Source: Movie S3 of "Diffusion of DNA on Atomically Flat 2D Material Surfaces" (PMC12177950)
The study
The authors place dye-labelled single-stranded DNA (ssDNA) on freshly exfoliated flakes of hexagonal boron nitride (hBN), an atomically flat crystal, and use single-molecule fluorescence and simulations to study how DNA and surface interact. There are no cells.

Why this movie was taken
It is one of four time-lapses (7, 15, 35 and 100 nt ssDNA) used to compare strand lengths. This one is most likely 35 nt; the frames carry no length label, so this is not certain. The ssDNA carries Cy3, so bright spots report labelled DNA; a few may be contaminants. Single panel, greyscale, wide-field epifluorescence, 532 nm excitation, in buffer (10 mM Tris-HCl pH 8.0, 50 mM NaCl) at room temperature. Camera frame time 100 ms; the file has 255 frames and the printed clock runs 00:00 to 00:50 (apparently min:s), so about 0.2 s per movie frame. Scale bar 10 µm.

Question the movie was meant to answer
How do individual ssDNA spots on the hBN surface behave over time, in position and persistence, and does this depend on strand length?

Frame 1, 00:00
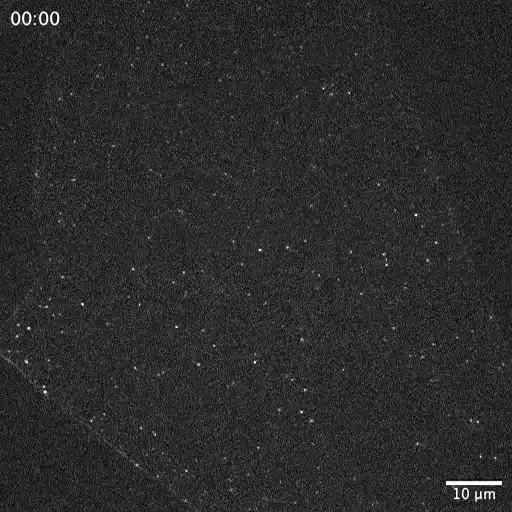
Single strands of DNA, probably 35 nt, have settled from buffer onto an atomically flat hBN crystal, each reporting its position through Cy3. On layered materials such as graphene and hBN, other work shows that bases lie against the surface through stacking-type van der Waals and hydrophobic contacts, while the charged phosphate backbone stays hydrated and 50 mM NaCl partly screens its repulsion. Many weak contacts can hold a strand yet let it slide as they break and re-form, so a longer strand should generally leave less readily. The movie will test whether strands stay put, wander or vanish, though loss of a spot could mean desorption, Cy3 bleaching or blinking.

At the start, the strands are sparsely adsorbed, mostly as well-separated points across the flake, with very few beyond its lower-left edge, so the DNA appears to favour hBN over the surrounding substrate. Several bright spots sit on or near that edge, where steps or defects might trap DNA. A strand is far smaller than the optical blur, so its conformation is hidden. Compact bright spots may be strands nearly still during the exposure or several together; fainter, elongated ones may be moving or neighbouring strands. One frame cannot distinguish these.

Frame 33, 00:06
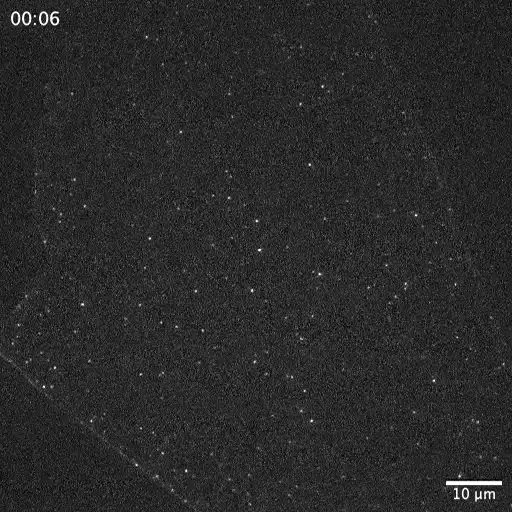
Over these six seconds, the DNA shows three behaviours on the hBN: some strands stay put, some visibly wander, and many are seen only briefly. Strands near the flake centre, inside the lower-left corner and along the lower-left edge keep their positions to within the optical blur, so they are probably held at defects or steps, or by many simultaneous base contacts. By contrast, a strand about 12 µm right of and above the centre moves about 1.3 µm in two seconds from 00:02 and then pauses, while one in the lower-left interior travels about 1.5 µm between 00:03 and 00:06. Such travel in small steps with pauses fits an adsorbed strand whose contacts break and re-form as it slides.

Other bright spots appear on formerly dark hBN as some fade, without net depletion. Bleaching alone cannot create new spots, so strands must be landing from buffer, moving in, or recovering from a Cy3 dark state. At least one spot inside the lower-left part of the flake disappears and returns at the same place, suggesting blinking or repeated capture. The surroundings remain nearly empty, strengthening the case for hBN-specific binding.

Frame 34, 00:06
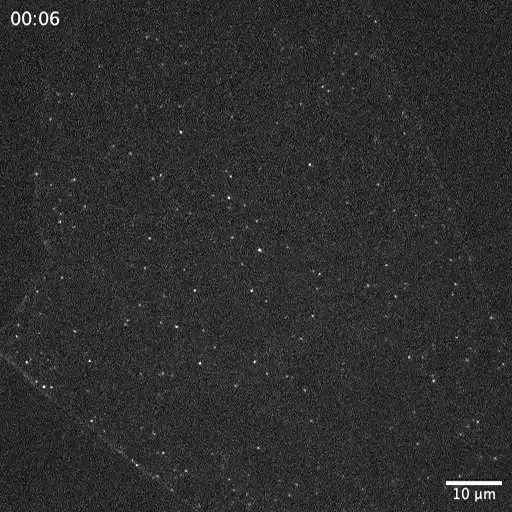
Within a single 0.2 s step, some of the DNA is kept and some exchanged, so much of the visible turnover must occur on a subsecond timescale. Strands near the flake centre, in its upper interior and at several points along the lower-left edge stay within about the optical blur, consistent with pinning or many simultaneous contacts. Meanwhile, a bright strand inside the left corner vanishes with no comparable new neighbour, as a single dye going dark or a departing strand would. Others, including one just above the centre, dim in place, though video compression may leave some faint remnants.

Cy3 spots also appear or brighten elsewhere: a close pair above and left of the centre, another near the lower edge, and a formerly faint site in the lower interior. Local dimming and brightening favour Cy3 fluctuations, or departure and capture during an exposure. Slow sliding cannot be judged here, because strands that wander a micrometre over seconds would shift by less than the blur in one step. Rapid hops longer than the blur remain possible, since successive appearances cannot be linked to one strand.

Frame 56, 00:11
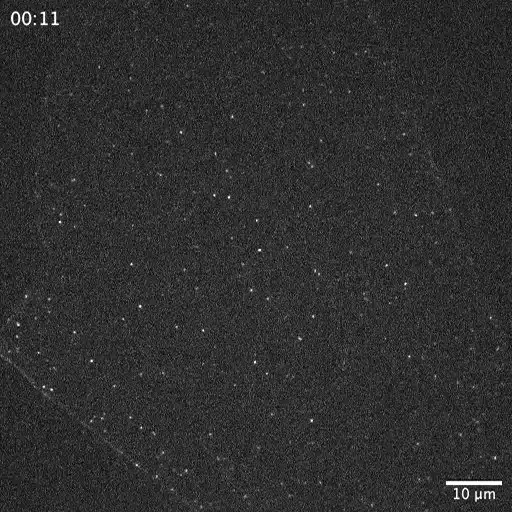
The DNA shows a spread of residence times and of mobility rather than a clean split between pinned and fleeting strands. Strands at the flake centre and in its lower interior hold position for the full five or so seconds, some dimming or brightening in place. Another, about 13 µm left of and below the centre, creeps about 0.9 µm in three seconds from 00:08 while jittering sideways, so it stays adsorbed yet mobile. Others stay for seconds and then go: two just inside the left corner remain visible for much of the interval but are lost or nearly lost by its end. Many weak base contacts, or sites of varying depth, might produce this range, although bleaching would end a trace the same way.

Left of centre, one strand seems to have jumped about 2.5 µm, but the new one appeared while the old was still faintly visible, so it was probably a separate arrival. Just above it, another site goes dark, relights and darkens again, fitting Cy3 blinking or repeated capture at a trap. The motion that can be followed is thus slow crawling, and arrivals still roughly replace losses.

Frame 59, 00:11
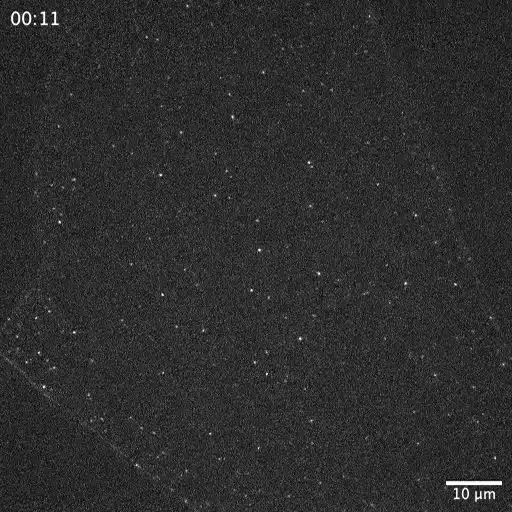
Some of the DNA is now caught arriving and departing within about 0.6 s, each time at a fixed position. Between the flake centre and its left corner, a new strand appears on dark hBN and stays put, suggesting capture from solution or the end of a fast hop or dark state. Nearby, a strand that had held its place disappears within one 0.2 s frame step, while another fades in place.

Retained strands also fluctuate: one at the lower-left edge dims and recovers, as does one in the left part of the flake. This fits Cy3 photophysics in pinned strands, without requiring detachment; motion within the exposure could contribute. Inside the left corner, one strand is lost as another appears about 3 µm away. A surface or solution-mediated hop is possible, but no track joins them and turnover is frequent, so chance replacement is equally plausible. The central strand remains fixed.

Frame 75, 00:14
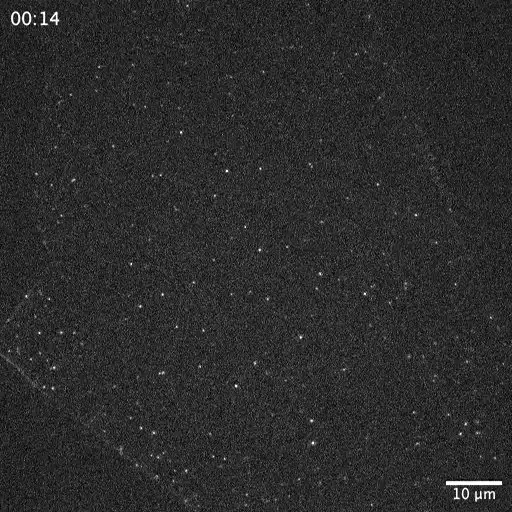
Over these three seconds, the DNA combines flicker at fixed sites with slow sliding of a few strands. The central strand never leaves its place. The bright strand below it fades strongly, then returns to the same spot, and another site lower still lights up, goes dark and lights again. Several bright spots that look new, including one near the lower edge, were already faintly present, so they brightened in place rather than landed. Some disappearances counted earlier as departures may therefore have been dark intervals, through Cy3 blinking or repeated capture at a defect.

In the lower-left interior, a strand slides about 0.8 µm along a straight line from about 00:13, as a molecule confined by a step edge might, although no step is visible here. Another, about 8 µm left of the centre, moves about 0.8 µm in the last second. These strands stay bound while their contacts are remade. True turnover probably continues too: a strand in the upper interior is nearly lost, and near the lower-right margin a small group lights up late, perhaps at clustered traps. The population is roughly maintained.

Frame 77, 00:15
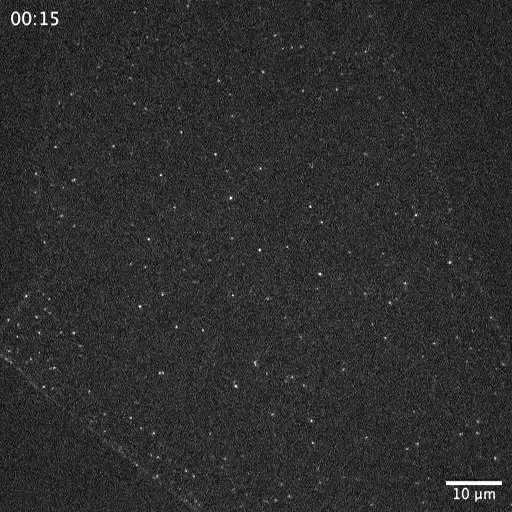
Even within about 0.4 s, the DNA renews much of its visible population while a subset stays locked and at least one strand moves. The central strand, its neighbour to the right and slightly below, and a bright one in the lower interior do not shift. Three new spots, one above and left of centre, one farther left and one near the right side, appear within one step and hold position in the next, as expected if strands are caught at a site or leave a dark state there. The first is about 3 µm from a fading strand, but both are visible together, so it is not a simple hop.

About 8 µm left of the centre, a strand shifts by about 0.7 µm in one step while staying visible, continuing its recent run, as sliding between temporary holds would produce. Other losses are different: a strand in the lower interior dims over two steps, while others right and upper-left of centre drop abruptly to faint remnants, which favours dye fluctuation or departure within an exposure. The late lower-right group has already lost one member, so its retention is uneven.

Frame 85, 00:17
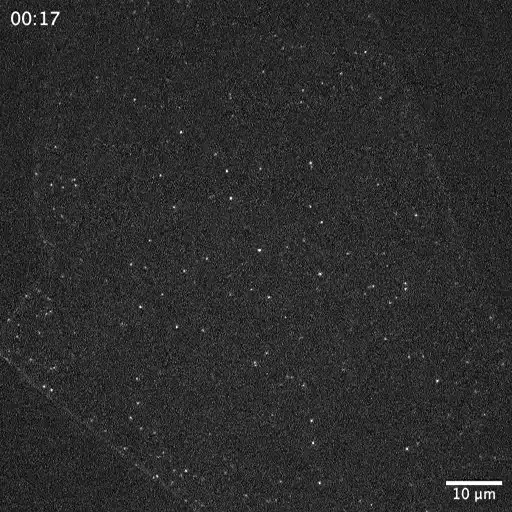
The DNA shows that a fixed position does not mean a steady signal. The strand to the right and slightly below the centre dims, drops to a faint remnant for one recorded frame, then regains nearly full brightness at its old position within about 0.6 s. Cy3 blinking on a pinned strand probably explains this, although rapid recapture at one trap remains possible. The "locked" strand in the lower interior, by contrast, weakens over about 1.5 s without moving and is lost, so that label now fits only the central strand and a few others. One Cy3 should bleach in a single step, so this graded loss suggests several dyes, unresolved flicker or small motion within each exposure.

The strand that had been moving left of the centre covers about another 0.7 µm in the first second and then holds nearly still, as if caught at a new site. Near the right side, a bright strand drops out abruptly, while farther down a faint site brightens and holds its position. Two neighbours about 1 µm apart right of centre flicker separately and end up visible together, indicating separate sites rather than one hopping strand.

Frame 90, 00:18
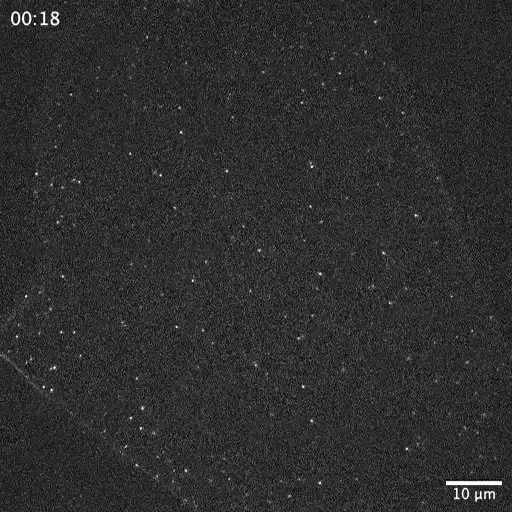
The DNA repeats its on/off behaviour at one site, strengthening the case for a retained strand with fluctuating Cy3. The strand to the right and slightly below the centre drops to a faint remnant, stays weak for about 0.8 s, then regains brightness where it was. Its first dim interval could have been chance recapture; a second at the same spot makes blinking, or a trap that repeatedly captures DNA, more likely. The central strand again holds position but dims.

Other strands show shorter contacts. In the lower interior, one appears about 2.5 µm from a persistent neighbour, remains for three recorded frames (roughly 0.6 s) and is lost without a track, as brief adsorption or a dark-state transition would produce. The separately flickering pair right of centre has largely faded, whereas a faint site above it brightens intermittently in place. The wandering strand about 9 µm left of the centre stays lit while moving to and fro over roughly half a micrometre to 1 µm, so it is loosely held rather than locked. Most signal is redistributed among fixed positions, but not all of it.

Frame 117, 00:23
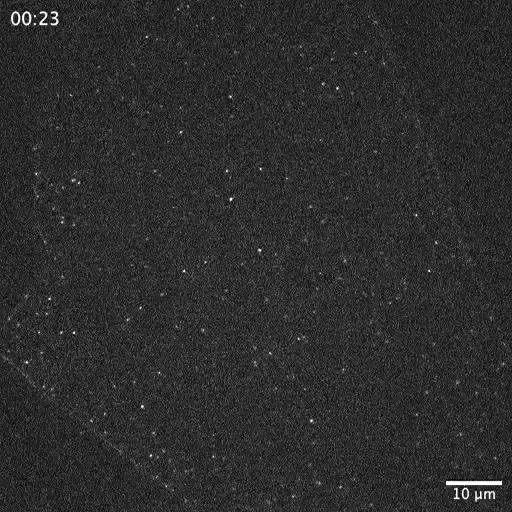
The DNA shows that long retention is not confined to strands present from the start. Two sites above and slightly left of the centre light up, one soon after the interval begins and the other about a second later, and both keep their positions through its end. The later one had been lit a few seconds before, so it is a reused address rather than a proven fresh landing. Deeper sites, or many base contacts, probably explain these stays. The central strand and one in the lower interior also hold throughout.

Other strands remain bound without being fixed. About 9 µm below the centre, one slides about 1 µm along a straight line from about 00:19 to 00:23. Left of the centre, a strand that seems to vanish beside a brightening neighbour about 2 µm away only dims and wanders over about 1 µm, so no hop is needed. Above right of centre, a strand persists for about four seconds, then disappears within the last second, through desorption or bleaching. The flickering strand right of the centre brightens, fades, partly recovers and dims again in place. Fewer bright strands remain now, but flicker makes net loss uncertain.

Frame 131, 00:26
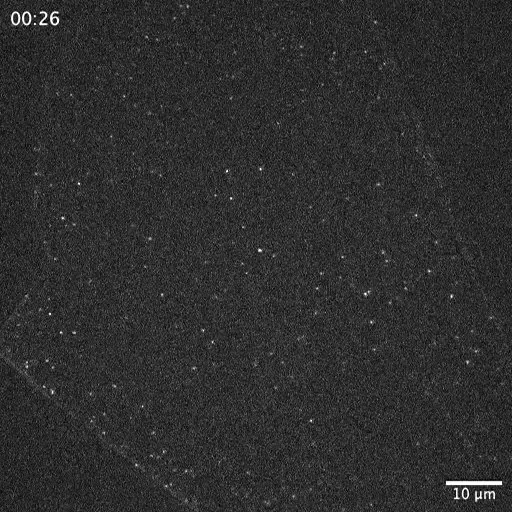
The DNA again holds many of the same sites while Cy3 emission at them rises and falls, so persistence of a site clearly outlasts continuous brightness. The central strand and two above it stay put for all three seconds, probably through many base contacts or at defects. Their neighbour, one of the long-lived strands, fades to a faint remnant for about half a second, then regains full brightness in the same place. Dye blinking explains that more simply than departure and exact return. Right of the centre, a pair about 1 µm apart flickers unevenly in place and ends bright, as two retained strands or adjacent traps would.

About 11 µm left of and below the centre, however, a strand slides about 0.9 µm between 00:23 and 00:25 and then holds its new position, as release from one site and arrest at the next would produce. Other strands are only briefly visible: two light up at separate places above and right of the centre, each for about a second or less, as brief adsorption or short emission would produce. Left and upper-left of the centre, several bright strands fade or vanish, while others become visible farther right.

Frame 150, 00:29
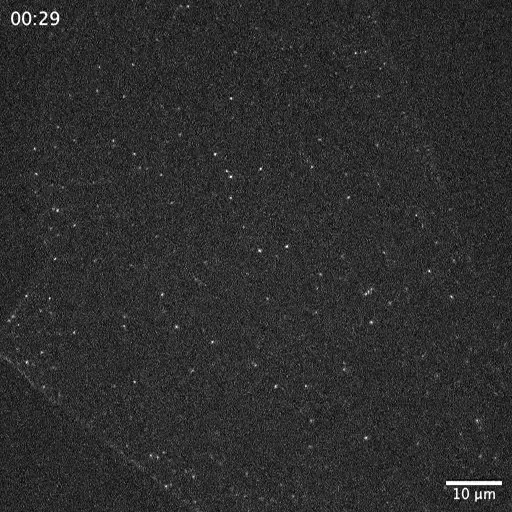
The DNA now shows clearly that a bound strand can move and stop again. Near the flake's left edge, a bright strand rests for more than a second, then travels about 1.6 µm between 00:26 and 00:28 while visible in every recorded frame, and settles beside another strand. It brightens again as it stops. Release from one defect, sliding and capture at another would produce this, because slow motion keeps it in view and motion within an exposure spreads its light.

Elsewhere, retention outlasts Cy3 emission. The central strand falls to a faint remnant for about 0.6 s near 00:28, then regains its brightness in the same place, most simply through blinking. A strand about 12 µm left of and below it stays put with dim spells after its earlier crawl. The faint streak at that place at 00:29 is about 1 µm long, so it could be that strand moving during the exposure or a brief neighbour beside it.

The close group right of the centre now looks like a row of emitters, two of them about 1 µm apart, as capture along a step or line defect would give.

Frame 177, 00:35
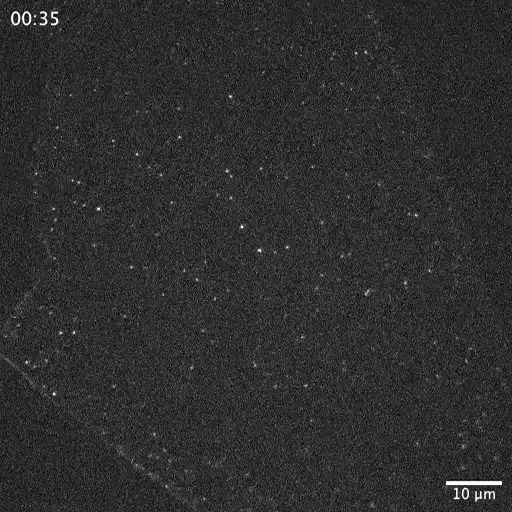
The DNA gives a second example of stop and go at one place. The bright strand that had settled near the flake's left edge holds until about 00:32, then moves about 1.8 µm between 00:33 and 00:35, fading as it goes, while its neighbour about 1 µm away stays put and separately visible. One strand has evidently left its trap while the next remains held. By contrast, the strand left of and below the centre, which crept earlier, rests at the place of the 00:29 streak through the whole interval, so motion on this surface is interrupted by holds lasting many seconds. Right of the centre, another strand also stays for over two seconds and then moves about 1.5 µm.

The central strand holds throughout. About 5 µm from it, a site brightens by 00:31, is dark in sampled moments through 00:33, then shines strongly again from 00:34, through a long Cy3 dark state or another capture. Inside the left corner, a strand persists while a neighbour about 2.4 µm away brightens alongside it, so they are separate strands. Another newly visible strand, farther up the left side, keeps its position from 00:34.

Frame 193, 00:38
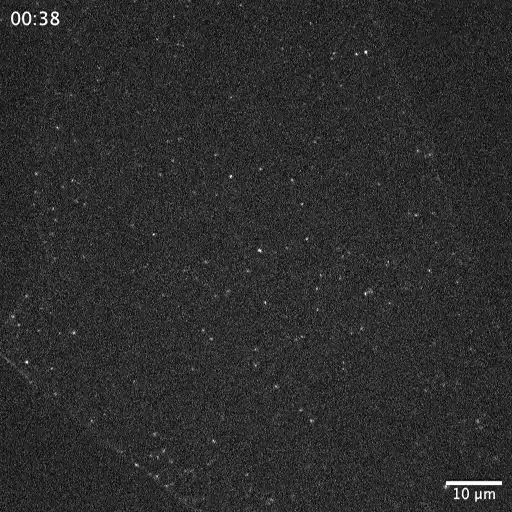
The DNA is both blinking and moving here. Near the flake's left edge, a faint strand that had lingered for over a second wanders about 2.5 µm in the two seconds to 00:38, and about 9 µm below the centre another slides about 0.9 µm along a straight line in the last second. Such motion fits strands whose contacts let them slip between temporary holds.

The central strand never moves, while the one about 5 µm above it goes dark near 00:36, relights about 0.35 µm farther along the straight line on which it has been creeping, and is missing at 00:38. A strand that slid while dark explains this better than a perfectly pinned blinking one. Other stays look shorter. The strand up the left side that held from 00:34 is lost by 00:36, through departure, bleaching or a dark state. Inside the left corner, one of the neighbours 2.4 µm apart drops to a faint remnant while the other holds, so they are separately retained. Above the centre, a bright strand goes as a neighbour about 1.2 µm away brightens and stays; both were visible at first, so a hop is unnecessary.

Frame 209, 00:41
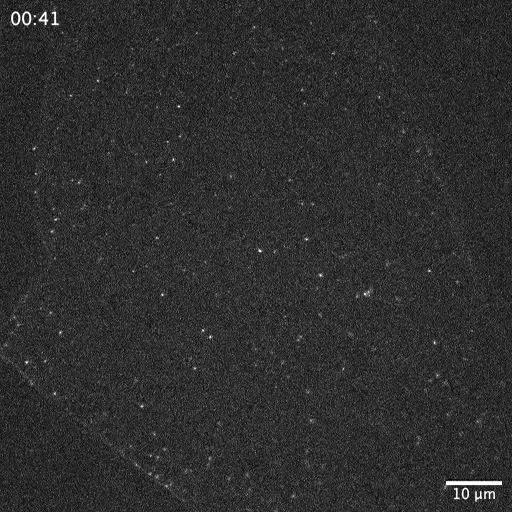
The DNA now shows a fixed and a wandering strand side by side in time. About 8.5 µm right of the central strand, one address switches on and off repeatedly between 00:38 and 00:41 without measurable displacement. A retained strand with blinking Cy3 fits best, though a trap that repeatedly captures DNA would look the same. Near the flake's left edge, by contrast, the faint strand that had wandered one way now travels nearly 3 µm back over about three seconds, seen in most frames, so it diffuses on the surface without leaving it. The back-and-forth path argues against transport in one direction.

Farther right and slightly lower, a faint site darkens and then shines strongly from 00:41. The central strand holds, as do two strands about 2 µm apart below and left of it, although the lower of these creeps about 0.3 µm. The strand about 5 µm above the centre relights around 00:40 and is lost again. Inside the left corner, signal seems to shift by over 2 µm, but both sites are lit together in between, so they are separate strands.

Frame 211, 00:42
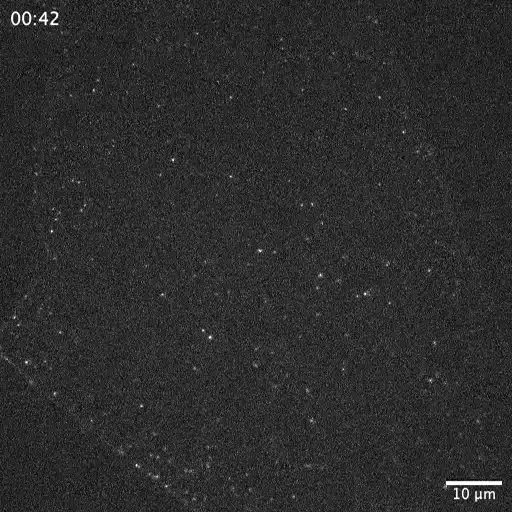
The DNA changes its visible membership within about 0.4 s without leaving its fixed addresses. The strand about 8 µm right of the central one drops to a faint remnant in one frame step and stays weak, adding another fall to its on/off record. A bright strand in the upper left interior vanishes just as abruptly. Single-step losses fit one Cy3 switching off or a strand leaving, and this short stretch cannot separate the two.

Gains look similar: one strand appears on dark hBN in the upper interior and holds, as capture or exit from a dark state would produce, while a faint site about 14 µm above the centre brightens in place.

Toward the lower right, signal seems to shift about 1.5 µm, but both sites are visible beforehand, so they are probably two separately fluctuating strands. The row right of the centre loses brightness at one end while another member holds, again suggesting separate emitters. The central strand and the pair below it do not move.

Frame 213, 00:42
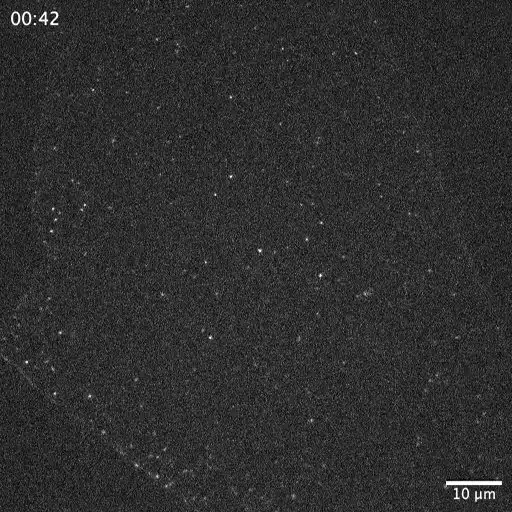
The DNA extends its on/off record: the strand about 8 µm right of the central one, reduced to a faint remnant and then effectively dark for one recorded frame, relights in place. This again favours a retained strand with blinking Cy3, though a trap recapturing DNA would look the same. The site about 14 µm above and left of the centre keeps brightening without moving, and several neighbours inside the left edge brighten together where faint signal already lay.

Losses run at two speeds. A bright strand upper-left of the centre is gone within one step, while one member of the pair below and left of the centre fades over two steps as its partner holds. Near the lower-left edge a strand appears within one step, fitting capture or a dark state ending. Left of the centre, signal seems to shift by about 3 µm, but the first site keeps a faint remnant, so a hop is unproven. The central strand stays fixed.

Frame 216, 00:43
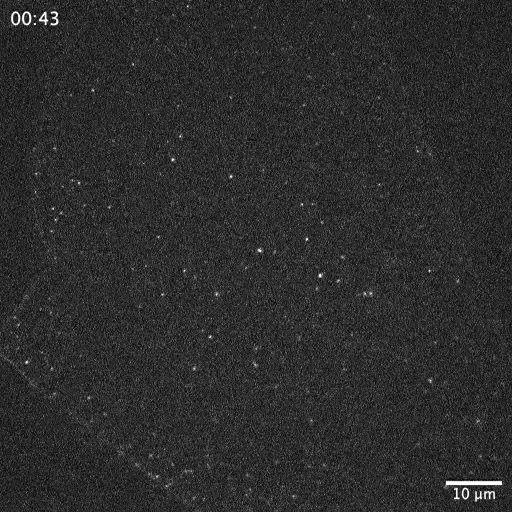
The DNA gives a useful test of apparent hopping: two neighbours about 2 µm apart near the flake's left edge take turns going dark. The lower is missing for one recorded frame and the upper almost missing in the next, yet both are lit at the start and end. They are therefore separate retained strands, or traps, with independently fluctuating Cy3, not one strand shuttling between sites.

Elsewhere, a strand appears upper-left of the centre and holds, just as a one-frame flash about 3.5 µm away fades. A hop fits, but the flash site seemed faintly lit beforehand, so separate fluctuations remain likely. In the left interior, a strand brightens and then vanishes within one step, by departure or a dye switching off. The row right of the centre resolves into distinct emitters, supporting clustered sites. The central strand stays put, and the blinking one about 8 µm to its right dims and recovers in place.

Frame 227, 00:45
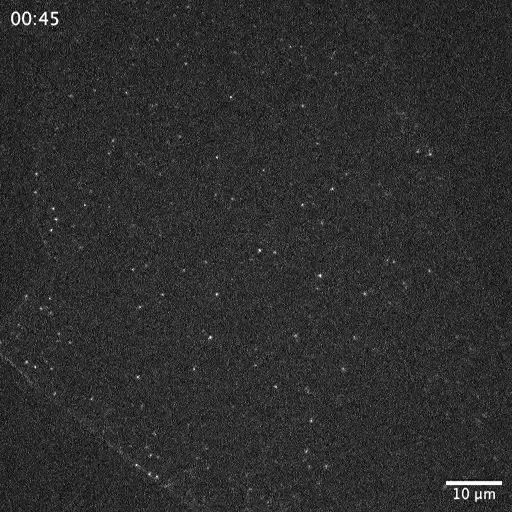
The DNA now shows a strand sliding close to the flake's fixed central one. It starts about 4 µm below and left of the central strand at 00:43 and moves about 1.5 µm toward it by 00:45, visible in nearly every frame, while the central strand does not shift. Because the neighbour is a still reference, the motion belongs to the strand, not the stage, and one surface evidently offers both deep holds and easy paths. A faint strand above and right of the centre also drifts about 1 µm.

Elsewhere light shifts among close neighbours. Below and left of the centre, a long-held strand dims as a site about 1.6 µm away brightens; both stay lit for around a second, then the first is bright alone. Independent Cy3 blinking on separate strands is the simplest reading. Still, one strand shuttling between two traps within an exposure could light both, so earlier notes were too firm in ruling out hops from simultaneous signal.

A bright strand above the centre holds for about a second, then is lost within two frame steps, by departure or dye loss. The blinker 8 µm right of the centre dims, recovers and is dark by the end.

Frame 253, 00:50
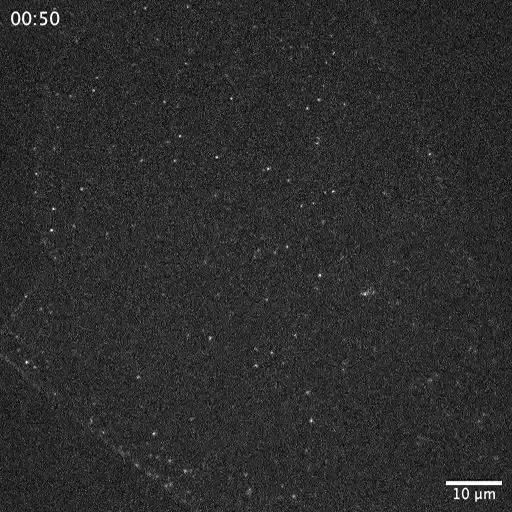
The DNA's most persistent address changes without going dark. At 00:45 the central signal falls to about half within one frame step and stays near that level, displaced by only about 0.1 µm. Loss of one of two emitters closer than the blur would do this, as would replacement at a neighbouring trap or a dye entering a dimmer state. The strand that slid toward it pauses about 2 µm away for some seconds and then moves a further 0.7 µm, ending about 1.4 µm from it. About 12 µm to the right of the centre, another strand persists throughout.

Below and left of centre, the long-held site dims to a remnant in one frame near 00:47 and recovers. Neighbours about 1.7 and 3.8 µm away light with it around 00:48, which fits separate strands better than one shuttling. The row right of centre regains several members, consistent with clustered traps. A lower-left interior strand brightens by 00:46, holds until 00:49 and is gone at 00:50.

Detected spots are now about a fifth fewer than during the first 25 seconds, so bleaching or departure slightly outpaces fresh capture and dark-state recovery.

